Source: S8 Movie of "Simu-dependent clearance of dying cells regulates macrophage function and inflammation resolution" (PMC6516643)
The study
The authors change the amount of apoptosis, or its clearance, in living fly embryos and film how macrophages (plasmatocytes) behave. Simu is a receptor for apoptotic cells, used by macrophages and glia.

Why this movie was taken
It compares undisturbed, random ("wandering") migration, without wounding, in four genotypes at stage 15, on the ventral midline. Top left: control. Top right: Df(3L)H99, a deletion of hid, reaper and grim, so no apoptosis. Bottom left: simu mutant (simu2). Bottom right: simu2;Df(3L)H99 double mutant. Macrophages express cytoplasmic GFP (crq-GAL4,UAS-GFP), shown in grey; GFP is excluded from phagosomes, so these look dark inside cells. Per the methods, frames are maximum projections of the region between epithelium and CNS, on a spinning disk microscope with a 40x objective, every 2 min for 1 h (printed clock 0 to 60 min). Scale bar 20 µm.

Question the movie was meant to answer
How do macrophage movement and appearance compare among the four genotypes, and does the presence or absence of apoptosis matter in embryos lacking Simu?

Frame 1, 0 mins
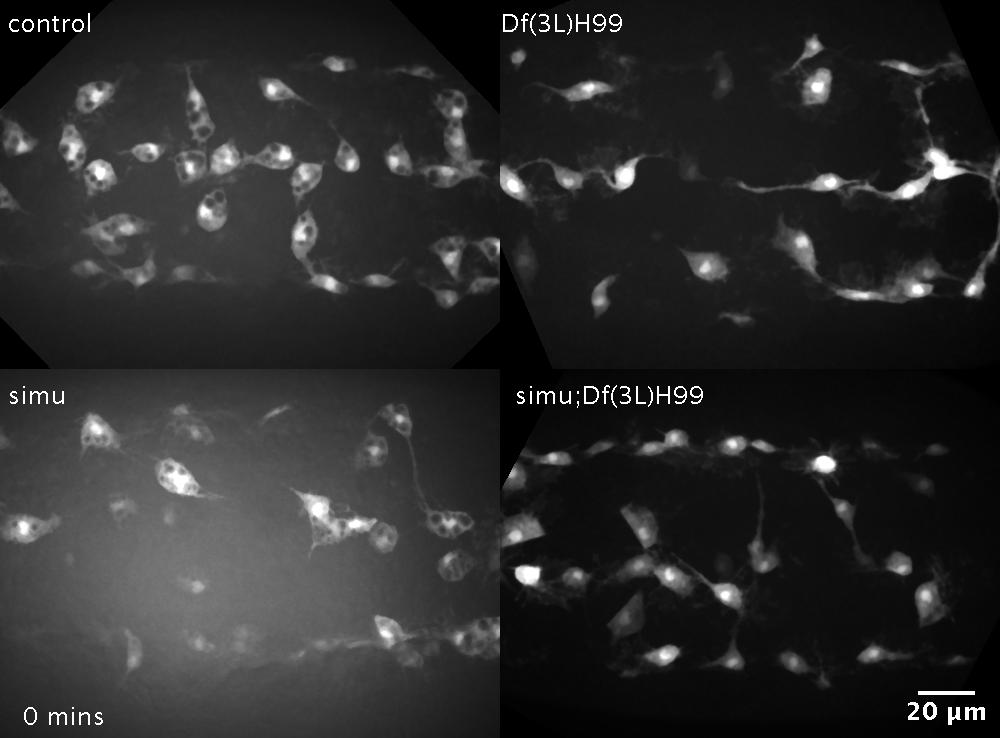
Plasmatocytes, the fly embryo's macrophages, patrol the haemolymph-filled space between the ventral epithelium and the CNS. By stage 15 they have spread from the head and occupy the midline and two lateral tracks, moving on lamellipodia and engulfing cells that die as the nervous system is shaped. Simu helps them and glia recognise and take up those corpses. The experiment separates two burdens: H99 removes the corpses, simu impairs their clearance, and the double mutant asks whether any simu defect needs apoptosis at all.

The cells already differ by diet. Control macrophages are rounded and packed with GFP-excluding vacuoles, probably phagosomes holding corpses. H99 macrophages have almost none: their cytoplasm is uniform around a brighter central spot, probably the nucleus, and several are drawn into long processes that meet neighbours along the midline and lateral tracks. Simu mutant macrophages are still vacuolated, so losing Simu has not abolished uptake; other receptors such as Draper may supply it. Fewer are in clear view here, although haze and focal depth make counting unreliable. The double mutants resemble H99, solid and unvacuolated, so vacuolation in simu mutants depends on apoptosis. One frame cannot show speed; migration remains to be tested.

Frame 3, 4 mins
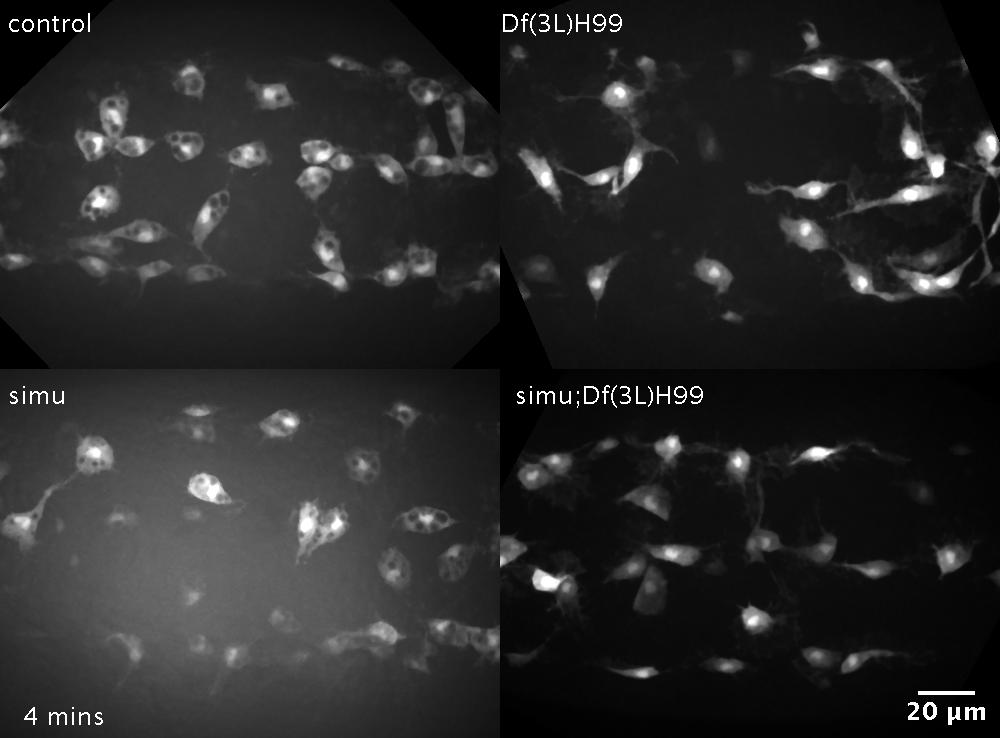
Macrophages in all four genotypes are crawling and remodelling their processes, so neither corpse load nor loss of Simu has stopped migration. A vacuole-laden control cell lying off the midline stretches until its tip nears the lateral track, while its phagosomes stay at the opposite end. A simu mutant cell between the midline and a lateral track, still vacuolated, shifts by roughly 10 µm, while another loses its long process within two minutes and rounds up. In H99, the linked midline chain partly breaks apart. A double-mutant cell sheds its thin tethers to its neighbours and moves about 13 µm toward the lateral track.

These changes probably reflect actin-driven protrusion at one end and myosin-driven retraction at the other. Drosophila macrophages are known to repel each other on contact (PMC4398973), which could explain the separations. The vacuole difference persists, so it is not a passing state. A handful of steps over four minutes cannot rank speeds between genotypes.

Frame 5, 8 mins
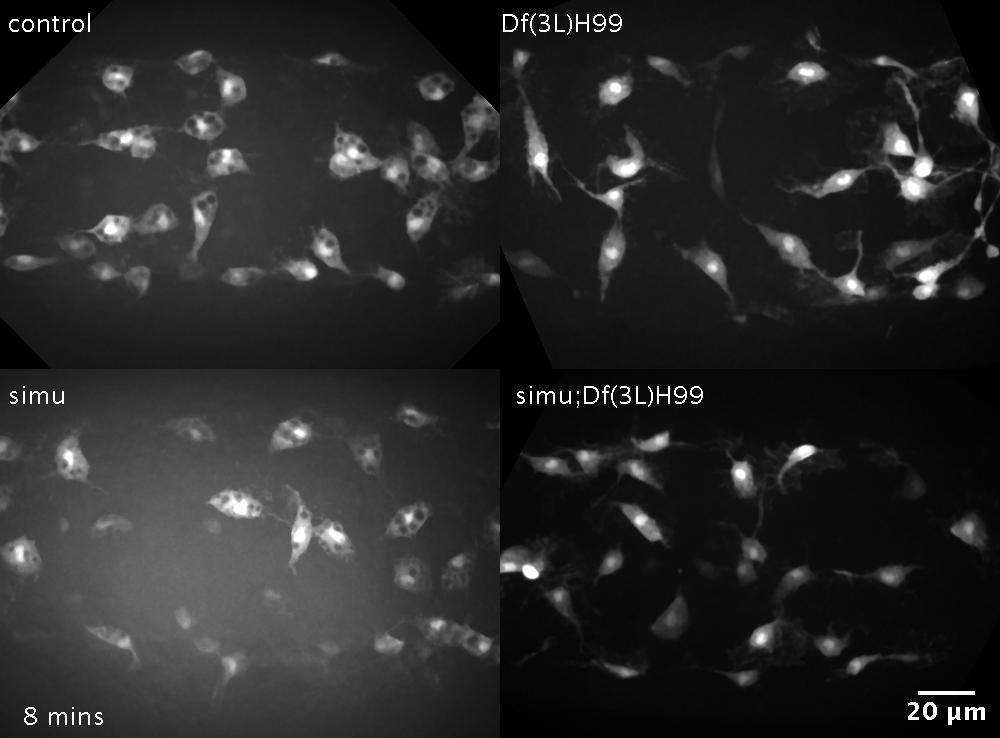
Macrophages in every genotype are breaking contacts and making new ones. One vacuolated control cell leaves its three-cell cluster and travels roughly 13 µm, mostly in the last two minutes, while its two partners press together. Another stretches out a long tail, then pulls it in and rounds up. This stretch-and-recoil fits adhesion at the rear giving way to myosin contraction, which the frames cannot show directly.

The spread-out H99 shape is equally dynamic: one midline cell loses a process of about 25 µm within two minutes, while another cell lengthens into a spindle. In simu mutants, a vacuolated macrophage advances about 11 µm toward a touching pair, whose members draw apart, one elongating. Unvacuolated double-mutant cells also relocate, one by about 15 µm.

The control cell that reached toward the lateral track stays stretched there, with its phagosomes still at the opposite end, and barely moves, so polarised protrusion does not always become travel. Losing Simu still leaves both crawling and vacuolation intact; relative speeds remain unresolved.

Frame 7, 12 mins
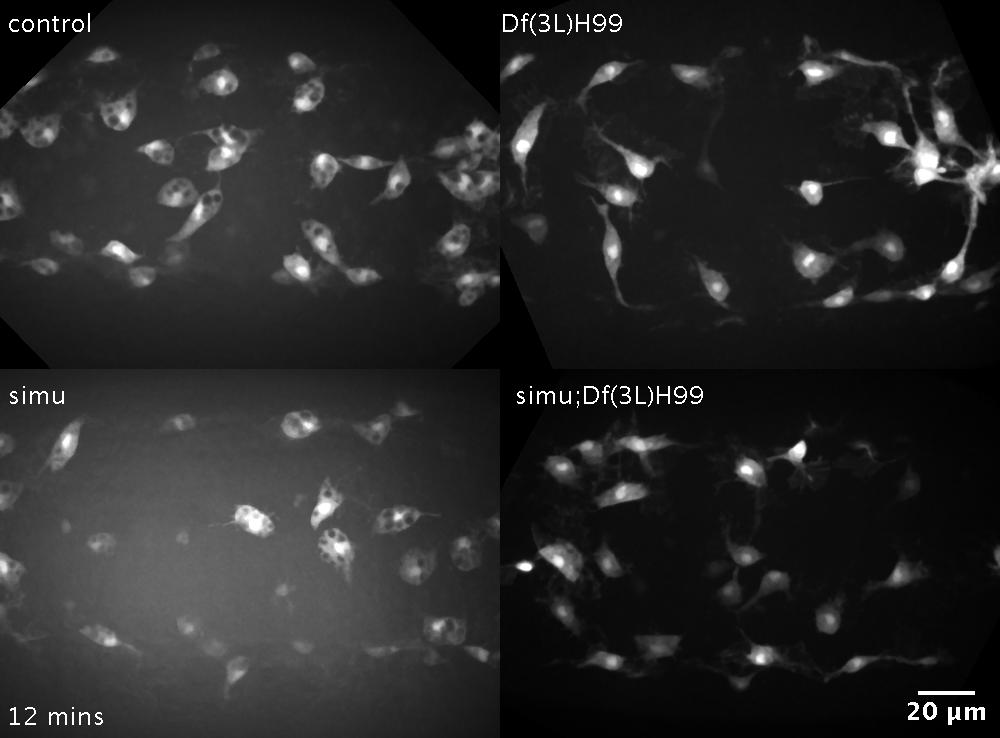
Phagosome-laden macrophages can travel quickly: a vacuolated control cell breaks from the touching group and covers roughly 20 µm toward a lateral track in four minutes. It stretches midway and rounds up beside another macrophage on arrival, while its former partner shifts away along the midline. This looks like contact repulsion, though a guidance cue could also explain it. Corpse load alone therefore does not hold a cell still, although one cell says nothing about the average.

H99 macrophages remodel their links in both directions. One midline spindle draws in its body and keeps only a thin thread toward the group it left, while nearby cells converge into a denser star-shaped hub, sharing thick processes, and others line up along the lateral track. Without corpses to handle, they may spend longer in such contacts, but this is a guess.

The simu pair completes its separation, one cell shortening as it moves about 13 µm, both still vacuolated. Double-mutant cells, still largely solid, make steps of similar size.

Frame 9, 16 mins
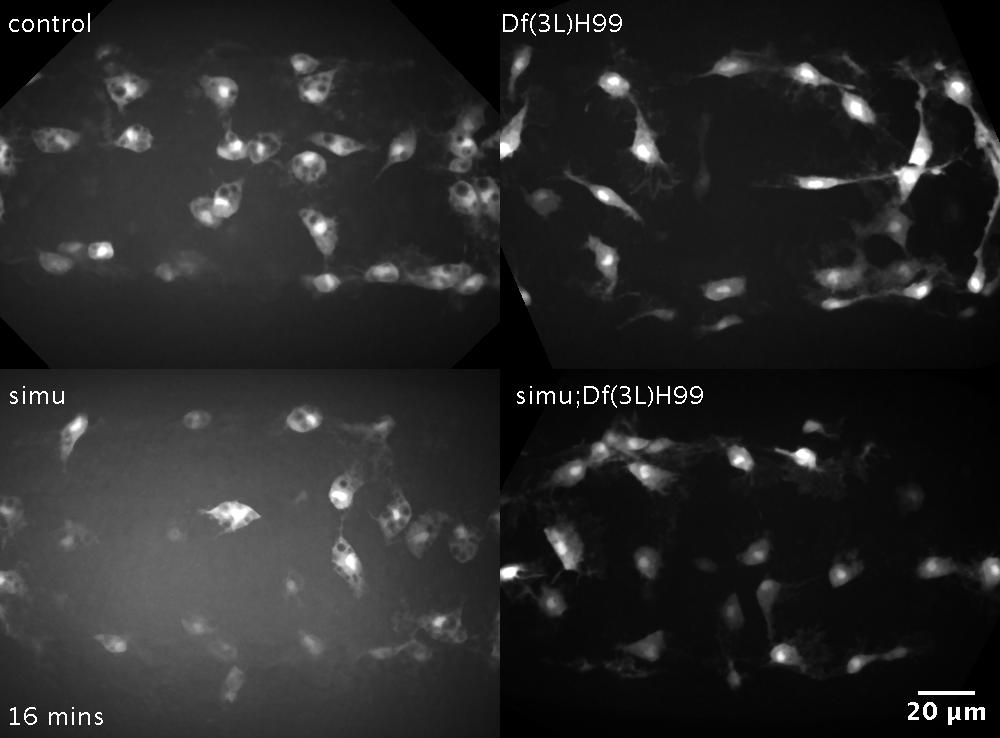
H99 macrophages dismantle the midline hub as readily as they built it. Over two minutes the hub thins to a single bridge, then breaks, leaving its cells in two separate strands; another member moves about 16 µm away toward a lateral track. Contact repulsion would explain this, though the pull of myosin on weak adhesions is also possible. Meanwhile, the midline cell that had drawn in re-extends to roughly 50 µm and meets the remaining hub cell, yet its body barely moves: changing shape and travelling are separate.

Vacuolated cells also stretch and recoil. A control macrophage pulls out a tail of about 30 µm and then shortens it, while another gathers in its tail against its partner. Two simu neighbours move apart on a thin thread, and a third becomes spindle-like, so phagosomes do not prevent elongation. Double-mutant cells remain largely solid, two covering 15–18 µm, without obvious loss of motility.

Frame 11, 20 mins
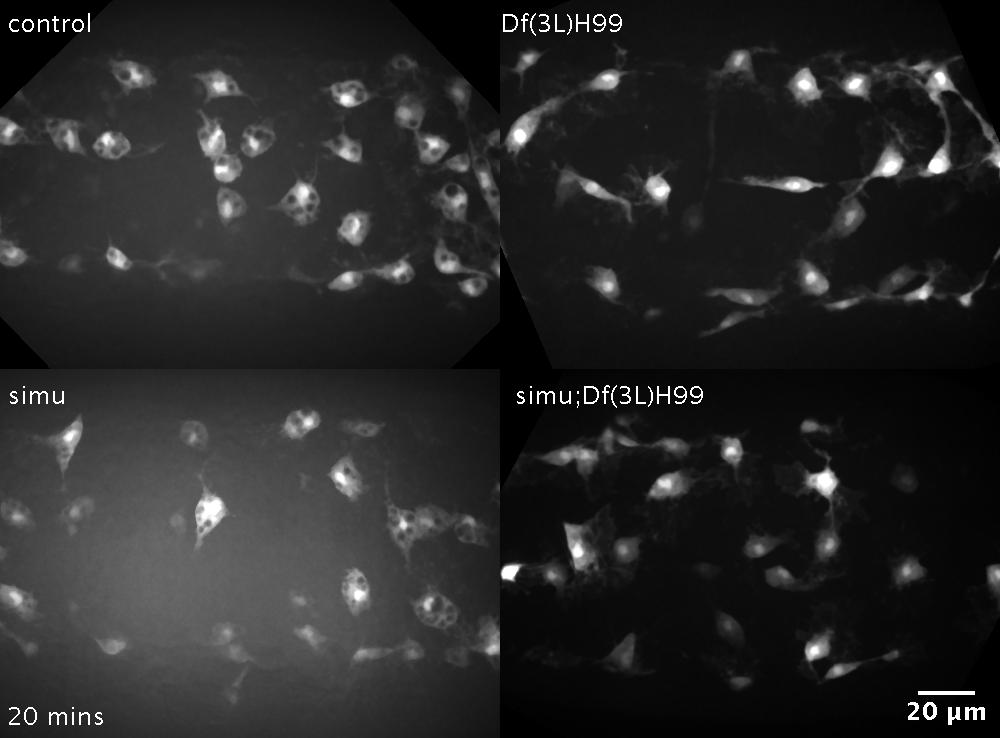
Contact followed by parting now recurs across genotypes, with or without corpses. In control, one vacuolated macrophage moves about 12 µm until it meets a neighbour by 18 min. The neighbour, which has drawn in its tail, has moved roughly 11 µm away by 20 min. That order favours contact repulsion, though chance wandering could look the same.

The two simu cells joined by a thread separate completely: the link breaks, one cell recoils its long tail, and it rounds up about 10 µm farther away. Another draws in its spindle, then extends processes at right angles to the old axis, presumably choosing a new actin-driven front. Both remain vacuolated, so the machinery for repolarising works without Simu despite a phagosome load.

In H99, a midline pair pulls apart, and another cell loses its long process and moves about 13 µm toward a spindle-shaped neighbour, putting out fine spikes. A solid double-mutant cell advances and bridges neighbours on both sides.

A difference in pace is now emerging. Averaged over the first 20 minutes, simu cell bodies move about 1.5 µm/min, against 1.8–2.2 in control, 1.9 in H99 and 1.8 in double mutants. One embryo each makes this provisional.

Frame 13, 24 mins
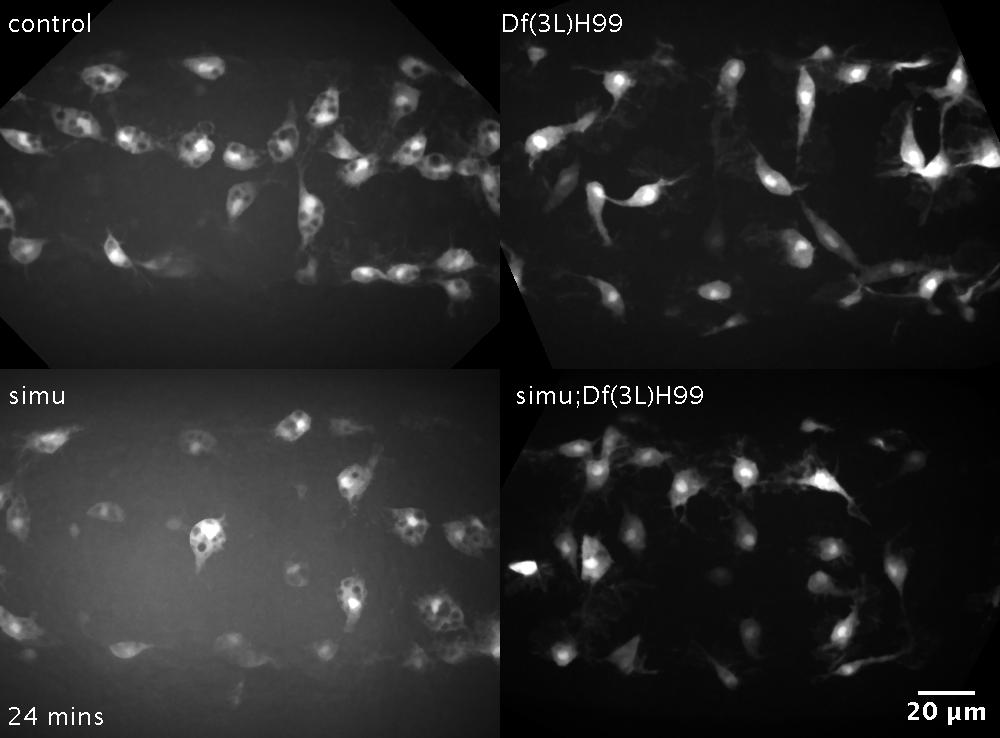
Macrophages in all four genotypes still cycle through stretching, contact and release, and having a full set of phagosomes does not prevent a fast step. A vacuolated control macrophage crosses about 20 µm in four minutes, leaving the space between a lateral track and the midline and stopping against a neighbour at the midline. Two others still touching at 22 min have separated by 24 min. The largest vacuolated control cell pays out a long, thin tail while its body moves only about 5 µm, so adhesion at the tail probably outlasts the pull of the front.

A simu mutant macrophage advances about 8 µm, keeping its rear process at 22 min and losing it by 24 min as it rounds up. Rear release therefore works without Simu.

In H99, an approaching cell touches its neighbour by 22 min, then draws back, leaving a curved tether. That order again fits contact repulsion with incomplete detachment. The bridging double-mutant cell loses one link, and another extends a long, thin process. Both remain unvacuolated.

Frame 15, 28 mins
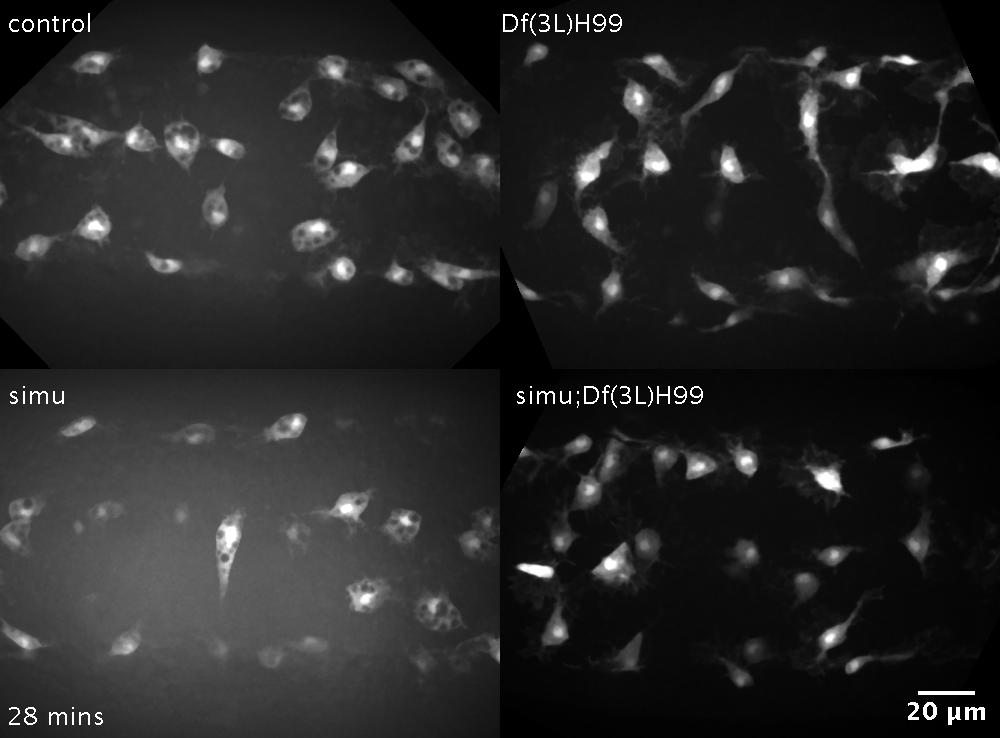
The macrophages are swapping partners rather than holding stable links, most clearly in H99. One midline cell, whose tip lay close to a spindle-shaped neighbour's, moves off about 16 µm. That neighbour instead aligns tip to tip with another cell's long process, then pulls free of its lateral-track contacts as its body shifts about 9 µm toward the new partner. Contact repulsion may explain the retreat, but not the new pairing.

The control cell that paid out a long tail has shortened it by 26 min and is round by 28 min, about 7 µm on, supporting delayed rear release. Another vacuolated control cell closes on a neighbour and overlaps it.

In simu, a rounded macrophage lengthens to about 30 µm and its vacuoles fall into a row, so phagosomes evidently rearrange as the cytoplasm narrows. In the double mutant, a solid cell recoils its process into a spiky star and another moves about 11 µm. Motility persists in all four.

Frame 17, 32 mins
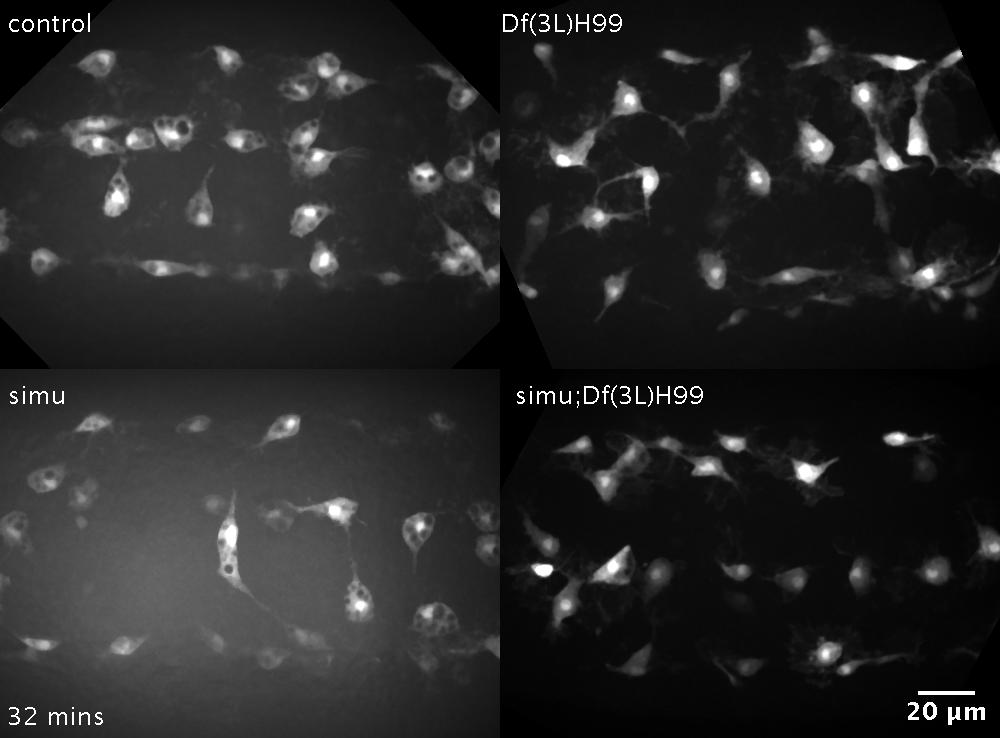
Losing Simu does not stop corpse-laden macrophages from building long links. One vacuolated simu mutant cell shortens by 30 min, then stretches into a spindle whose thread reaches a lateral-track cell, spanning about 55 µm by 32 min, with its vacuoles still in a row. Two simu neighbours are also joined by a thin thread from 30 min. This weakens my guess that such contacts favour cells without corpses.

In H99, the new tip-to-tip pairing is brief: its two bodies first draw together, the lower by roughly 14 µm in two minutes, but by 32 min they have separated, the upper cell compact. Pull along the shared process, then repulsion, could explain this order. Elsewhere, two processes meet in a new bridge.

A control cell loses its tail by 30 min and ends about 14 µm away, again consistent with rear release; another moves 12 µm toward the midline group. A solid double-mutant cell recoils its process into a spiky, rounded body.

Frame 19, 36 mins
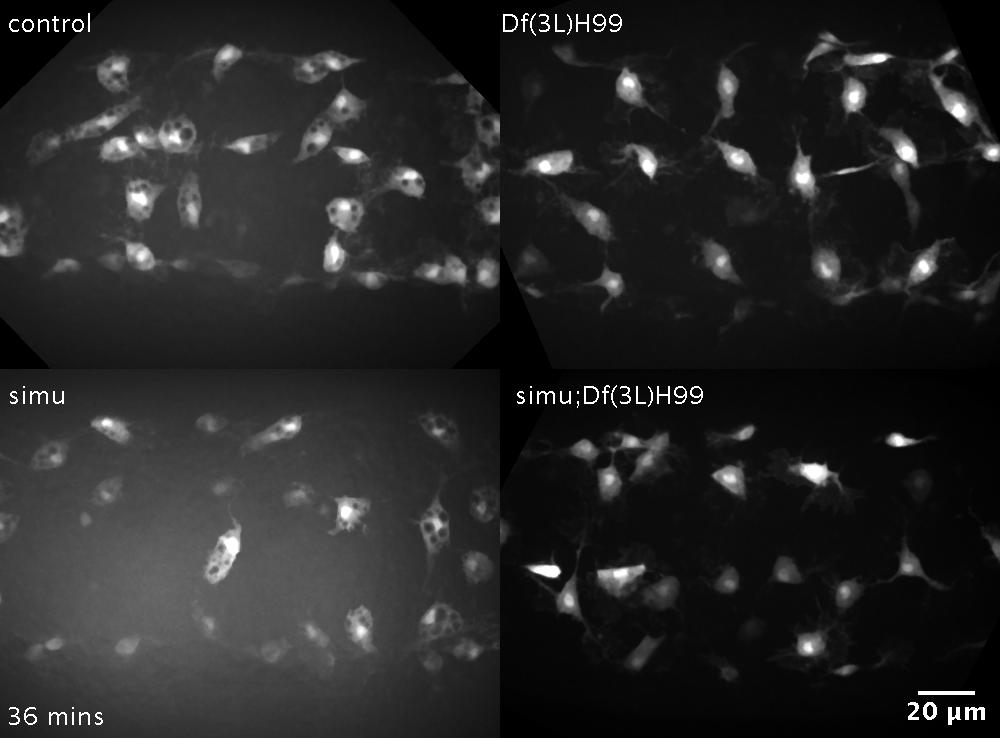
The long links that simu mutant macrophages build prove as short-lived as those of H99 cells. By 34 min the vacuolated spindle has lost its thread to the lateral track, ruffles at that end, and reaches thinly toward a macrophage on the opposite track. By 36 min it is a stout body of roughly 23 µm with a short tail, its vacuoles bunched rather than in a row. Losing one anchor, then recoiling from the other, fits weak adhesion overcome by myosin tension. The thread between its two simu neighbours also breaks: one cell becomes a spiky star, the other moves about 10 µm away.

In H99, the lateral-track spindle draws in from about 45 µm to a compact body. A midline cell moves roughly 10 µm toward it, a faint process between them.

Two control cells close from about 29 to 18 µm apart, still vacuolated; a solid double-mutant cell shifts about 10 µm and becomes three-pronged. Shape change and movement thus continue with or without Simu or apoptosis.

